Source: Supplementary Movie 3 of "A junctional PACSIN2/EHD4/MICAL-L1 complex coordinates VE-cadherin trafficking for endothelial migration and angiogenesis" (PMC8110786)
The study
The authors use cultured primary human umbilical vein endothelial cells (HUVECs) and mouse retinas to study how junctions between neighbouring endothelial cells are remodelled during collective migration and blood vessel sprouting. VE-cadherin is the transmembrane adhesion protein of these junctions. EHD4 belongs to a family of proteins linked to endocytic trafficking.

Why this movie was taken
To follow EHD4 and VE-cadherin together in living cells. HUVECs express EHD4-GFP and VE-cadherin-mCherry (labelled VEC-mCherry); no knockdown is stated. Three panels show the same field: left, EHD4-GFP in grey; middle, VEC-mCherry in grey; right, merge with EHD4 green and VE-cadherin red. Widefield fluorescence, 60x oil objective (1.49 NA), one frame every 15 s for about 10 min; the printed clock (hh:mm:ss) runs from 00:00:00 to 00:09:45. No scale bar is visible in the frames supplied. Expression of the two tagged proteins may differ between cells.

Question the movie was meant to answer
Where is EHD4 relative to VE-cadherin where neighbouring cells meet, and how do the two signals and the cell contact change over time?

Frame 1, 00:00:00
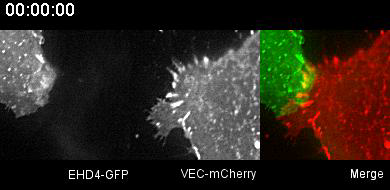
Two endothelial cells are meeting at a remodelling contact, and each appears to carry mainly one tag: EHD4-GFP fills one cell, and VEC-mCherry its neighbour. This mosaic expression means that overlap at the contact can reflect proteins in apposed or overlapping membranes, not necessarily in the same cell. VE-cadherin binds VE-cadherin on the adjacent cell and couples through catenins to actin, so junctions hold while cells pull and migrate; endocytosis and recycling renew it. EHD proteins are membrane-binding ATPases that shape and help cut endocytic membranes, so the movie asks whether EHD4 gathers where these junctions are reworked.

At the start, VE-cadherin is concentrated in short, finger-like clusters roughly perpendicular to the contact, an arrangement that in other endothelial work marks junctions pulled by actin bundles. A more linear junction continues below, where the dark neighbour is probably an unlabelled cell. The VEC-mCherry cell also seems to send a thin, spiky-edged protrusion along the EHD4 cell, suggesting overlap. EHD4 forms scattered puncta, probably endocytic structures, a diffuse pool and a bright elongated patch at the cell edge. The two signals overlap around several VE-cadherin fingers, but one frame cannot show recruitment or uptake, and widefield cannot separate stacked membranes.

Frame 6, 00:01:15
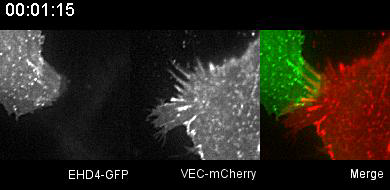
The contact is being drawn out: the VE-cadherin cell's margin withdraws while the far ends of its fingers stay almost fixed against the EHD4 cell, so the upper clusters stretch into longer, thinner and dimmer fingers with deepening gaps between them. Adhesion at or near the tips probably holds while actin-based contraction pulls the cell body back. Over the same minute the EHD4 cell pushes a rounded lamella forward among the fingers. In other endothelial work, such cadherin fingers trail from one cell and are engulfed by its follower, which fits this geometry.

EHD4 loses its initial edge patch and, by the end, forms bright streaks and puncta within its own cell near the upper finger ends, possibly on membrane wrapped around them. Small VE-cadherin spots also appear near one tip; uptake is possible but not shown. The lower "protrusion" does not advance and becomes ribbed, so it may instead be a sheet being withdrawn.

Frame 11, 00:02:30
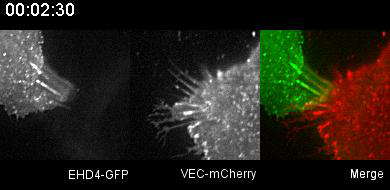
EHD4 now assembles at the trailing ends of the stretched fingers. Within its own cell it turns from puncta and short streaks into bright rods aligned with the VE-cadherin fingers; the longest appears by about 2:00 and lengthens toward the lamella over the next 30 s. That rod begins behind the last visible VE-cadherin, is brightest around the point where the finger fades out, and dims where the finger brightens toward the retreating cell, so EHD4 does not simply scale with cadherin amount. In other endothelial work, follower cells enclose such fingers, and the curvature-binding protein PACSIN2 gathers at the same trailing ends, on one cell's side only (PMC4947187, PMC13404086). EHD4 probably coats strongly curved membrane that the EHD4 cell folds around each finger's end, although tubular endosomes lying alongside would look similar.

Retraction meanwhile continues steadily: the VE-cadherin cell's margin draws back while the upper finger ends stay nearly fixed, so the fingers lengthen and fade, and one cluster shrinks to a small bead near its tip. The EHD4 lamella advances at a similar pace, keeping the cells overlapped. The lower sheet separates into thin, branched strands, supporting withdrawal rather than protrusion. No VE-cadherin finger visibly pinches off, so uptake remains unproven.

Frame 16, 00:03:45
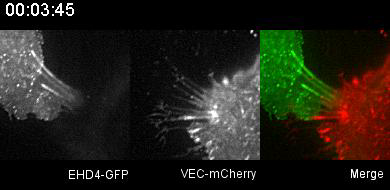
The VE-cadherin cell now draws its fingers toward one point, where tension probably concentrates. As it keeps withdrawing, its fingers straighten into a fan of thin strands, and from about 3:00 VE-cadherin builds into a bright focus at its margin where the central strands converge. Contractile actin bundles probably gather there and sweep cadherin and membrane together, although folded membrane or clustered vesicles could also brighten it. The finger ends stay nearly in place, so adhesion probably still holds; the upper ones break up into faint beads, without visible transfer into the EHD4 cell.

EHD4 redistributes rather than simply accumulating. A new segment appears near the upper finger ends by about 3:15, and the upper line becomes long and curved, reaching from the cell body into the lamella, while the lower rod shortens. This favours EHD4 on membrane shaped along the fingers over a fixed structure. The EHD4 cell follows the retreating margin, its lamella tapering, and pushes out a second rounded lobe from about 3:00 alongside the lower VE-cadherin strands.

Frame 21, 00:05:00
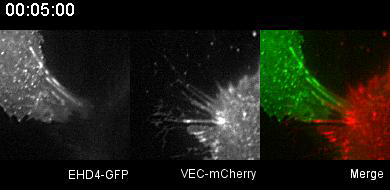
The two cells remain joined by fewer, straighter VE-cadherin links, which probably carry the load. The VE-cadherin cell keeps withdrawing, its upper fan thins to a few strands, and one lower strand stands out straight, as if taut, between the bright marginal focus and nearly stationary distal branches. Contraction probably runs through actin behind that focus. The focus travels inward with the margin and briefly looks ring-like near 4:30, perhaps a membrane fold or vesicle. The upper finger ends fade into sparse beads, but no uptake is seen.

EHD4 shifts along the contact toward the retreating neighbour: its long upper line resolves into parallel segments extending into the lamella, while the older lower rod dims. These segments follow the upper strands and are brightest over their faint, beaded trailing parts, whereas the taut-looking, cadherin-rich strand at the lamella's edge has little EHD4. Membrane wrapping thus fits better than simple cadherin binding. EHD4 puncta also become more prominent behind the lines, possibly endosomes. The EHD4 cell's second lobe pushes out until about 4:15, then flattens.

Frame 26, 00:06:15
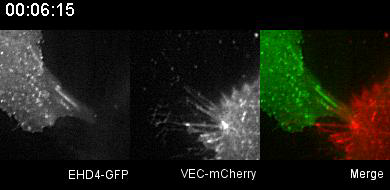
EHD4 draws in to the trailing ends of the remaining upper strands. Farther back, where VE-cadherin survives only as sparse beads, the EHD4 line reaching into the cell body largely fades by about 6:00. Parallel segments persist in a tapered arm and now begin where the continuous VE-cadherin strands end, with a bright spot at the upper strand's end by 6:15, while the lower segment becomes beaded. EHD4 probably marks membrane curved around the junction's end and is lost once the finger there has gone; overlap with VE-cadherin at some beads does not prove uptake.

The EHD4 cell draws in the lamella between its two contact points from about 5:30, opening a concave bay between the arm and a rounded lobe that swells below; overall it still spreads slightly. Cells often arc inward like this between adhesions under tension, so actin contraction probably shapes the bay.

The VE-cadherin cell's margin and focus go on withdrawing at roughly two thirds of their previous pace, and the arm's faint tip follows them. The straight strand dims but keeps a bright bead at the lobe's edge, and a second strand separates beside it, so the load is probably shared again.

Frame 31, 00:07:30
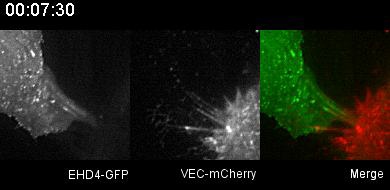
The EHD4 cell spreads over more of the contact while its neighbour goes on withdrawing. Its lower lobe widens and largely fills the concave bay, probably by actin-driven protrusion, while the tapered arm keeps up with the neighbour's margin along the upper VE-cadherin strands.

The bright VE-cadherin bead on the straight strand hardly moves as the lobe's edge reaches and passes it. From about 6:30 to 6:45 the bead overlaps with EHD4 signal, which could mean wrapping or just thin lamella lying over it. The marginal focus keeps retreating, so the distance it spans to the bead grows by about a tenth, as expected if the strand is being pulled out. The neighbouring strand is lost from view by 7:30.

EHD4 leaves the arm and begins to return within seconds. The two bright segments shorten and are nearly gone at 7:15, although puncta in the cell body stay sharp, so a focus change is unlikely to explain the loss. By 7:30 a short bright segment is back at the trailing end of the lower upper-fan strand, with faint lines toward the neighbour. VE-cadherin strands persist throughout, so EHD4 association is transient. An elongated EHD4 structure in the cell body from 7:00 is probably an endosome, but no transfer from the contact is visible.

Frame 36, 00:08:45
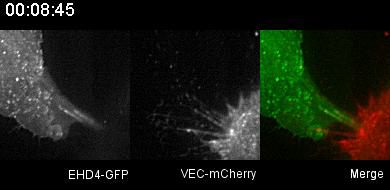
EHD4 builds up again at the trailing ends of the upper VE-cadherin strands. A bright spot marks the rear end of the lower of these strands from 7:45 to 8:15, at or just behind its last VE-cadherin bead, and parallel EHD4 lines run forward from there. The spot fades at 8:30 while the lines persist, and by 8:45 it has partly recovered and the lower line reaches farther toward the neighbour. The EHD4 cell is probably recoating membrane curved around these ends as its arm moves forward.

EHD4 also gathers at the straight lower strand, which earlier carried little. Puncta appear along the lobe's edge at 8:00, and from 8:15 a rounded, ring-like structure forms there, overlapping the VE-cadherin bead. It could be membrane folding around the finger end, a ruffle or a large endocytic vacuole. The bead dims but stays connected to its strand, so engulfment is not shown to be complete.

The VE-cadherin cell's margin keeps withdrawing at about the same slow pace, and the EHD4 arm follows it. Its marginal focus moves back with it and dims. A short spike of the cell's lower margin appears below the straight strand, but only that strand still runs from focus to bead.

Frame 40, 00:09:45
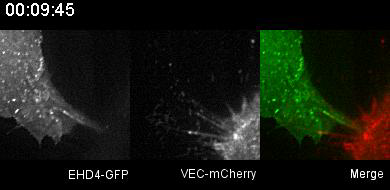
The contact holds to the end: the VE-cadherin cell still withdraws, and the EHD4 cell's arm follows. EHD4 rises once more at the trailing end. In the arm, the lower EHD4 line brightens at its rear end, just behind the end of its VE-cadherin strand, peaking around 9:15 to 9:30, then dims but stays aligned with the strand; its parallel partner weakens. This again suggests that membrane around the strand ends is repeatedly coated and uncoated.

The ring-like EHD4 structure at the lobe flattens into streaks by 9:15 and disappears, while the VE-cadherin bead stays in place on its strand. The ring was therefore more likely a transient ruffle or fold than completed engulfment. The lobe's lower margin becomes scalloped with pointed tips, probably pulling in between remaining attachments.

EHD4 puncta also line up near the cell's free edge by 9:45, where only one faint VE-cadherin bead is seen, so EHD4 can assemble away from a continuous VE-cadherin strand. The marginal VE-cadherin focus moves back with the margin without clear further gain or loss, and the straight strand still joins it to the bead. No transfer of VE-cadherin into the EHD4 cell is shown.

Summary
Two endothelial cells stay joined by VE-cadherin while one withdraws and the other follows. VE-cadherin probably holds the cells together while actin contraction pulls, and EHD4 probably coats membrane that the following cell curves around the trailing ends of its neighbour's fingers. At 00:00, the cadherin cell has short, bright fingers and EHD4 is mostly punctate and diffuse, with one edge patch. The cadherin cell's margin retreats throughout, at little more than half its early pace after about 03:00, and its fingers lengthen and thin while the EHD4 cell advances among them. EHD4 forms rods at and behind the ends of the upper fingers (by 02:30), which become longer parallel lines shifted toward the neighbour (03:45 to 05:00). VE-cadherin gathers at a marginal focus from about 03:00, with a straight, taut-looking strand running from it by 05:00. The EHD4 cell's edge bows inward from 05:30, then spreads over this strand's bead by about 06:45. EHD4 nearly leaves the upper strands at 07:15, is back at a trailing end by 07:30, and rises again around 08:00 and 09:15 to 09:30. The contact still holds at 09:45.

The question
The movie answers partly. EHD4 lies in puncta, in a diffuse pool and, at the contact, in lines along VE-cadherin fingers. These lines are strongest at the trailing end, where cadherin is dim or has just ended, and weaken toward the retreating cell (02:30, 06:15, 08:15, 09:45). In other work the curvature-binding protein PACSIN2 gathers at the same end, on one side of the junction (PMC4947187). EHD4 appears, shifts and fades while the strands persist (07:15), so the association is selective and transient. VE-cadherin changes from clusters into thin strands, beads and a bright focus as the contact stretches. Cell-body cadherin signal falls only by roughly a tenth, so bleaching alone is unlikely to explain the dimming of strands and beads. Because each cell mainly shows one tag, EHD4 is seen only in the following cell, whose own cadherin is invisible. Widefield cannot resolve wrapping, and neither uptake nor EHD4's necessity is shown.

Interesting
First, EHD4 disassembles and reforms on persisting strands (07:15 to 09:30). ATP hydrolysis has been proposed as a timer for EHD4 coat disassembly (PMC9741607); tension could also set the cycle. The loss and return are clear, and puncta elsewhere stay sharp at 07:15, so focus is an unlikely cause, but the mechanism is speculative. TIRF or lattice light-sheet imaging of wild-type and ATPase-mutant EHD4, with a membrane marker, would test this.

Second, VE-cadherin strands converge on one marginal focus (from 03:00, still bright at 09:45). It may be a contractile hub or folded membrane. The convergence is clear, the mechanism is not. Imaging actin and myosin, then cutting the straight strand by laser, would show whether it bears load.

Third, the withdrawing cell leaves branched cadherin strands and beads within the area the EHD4 cell covers (05:00 to 09:45). The remnants could guide the follower or be taken up by it; in other endothelial cultures about 9% of internalized VE-cadherin vesicles came from a neighbour (PMC4947187). I am moderately sure of the overlap only. Surface-accessible cadherin antibody labelling and a membrane dye would separate remnants outside the cell from internalized material.

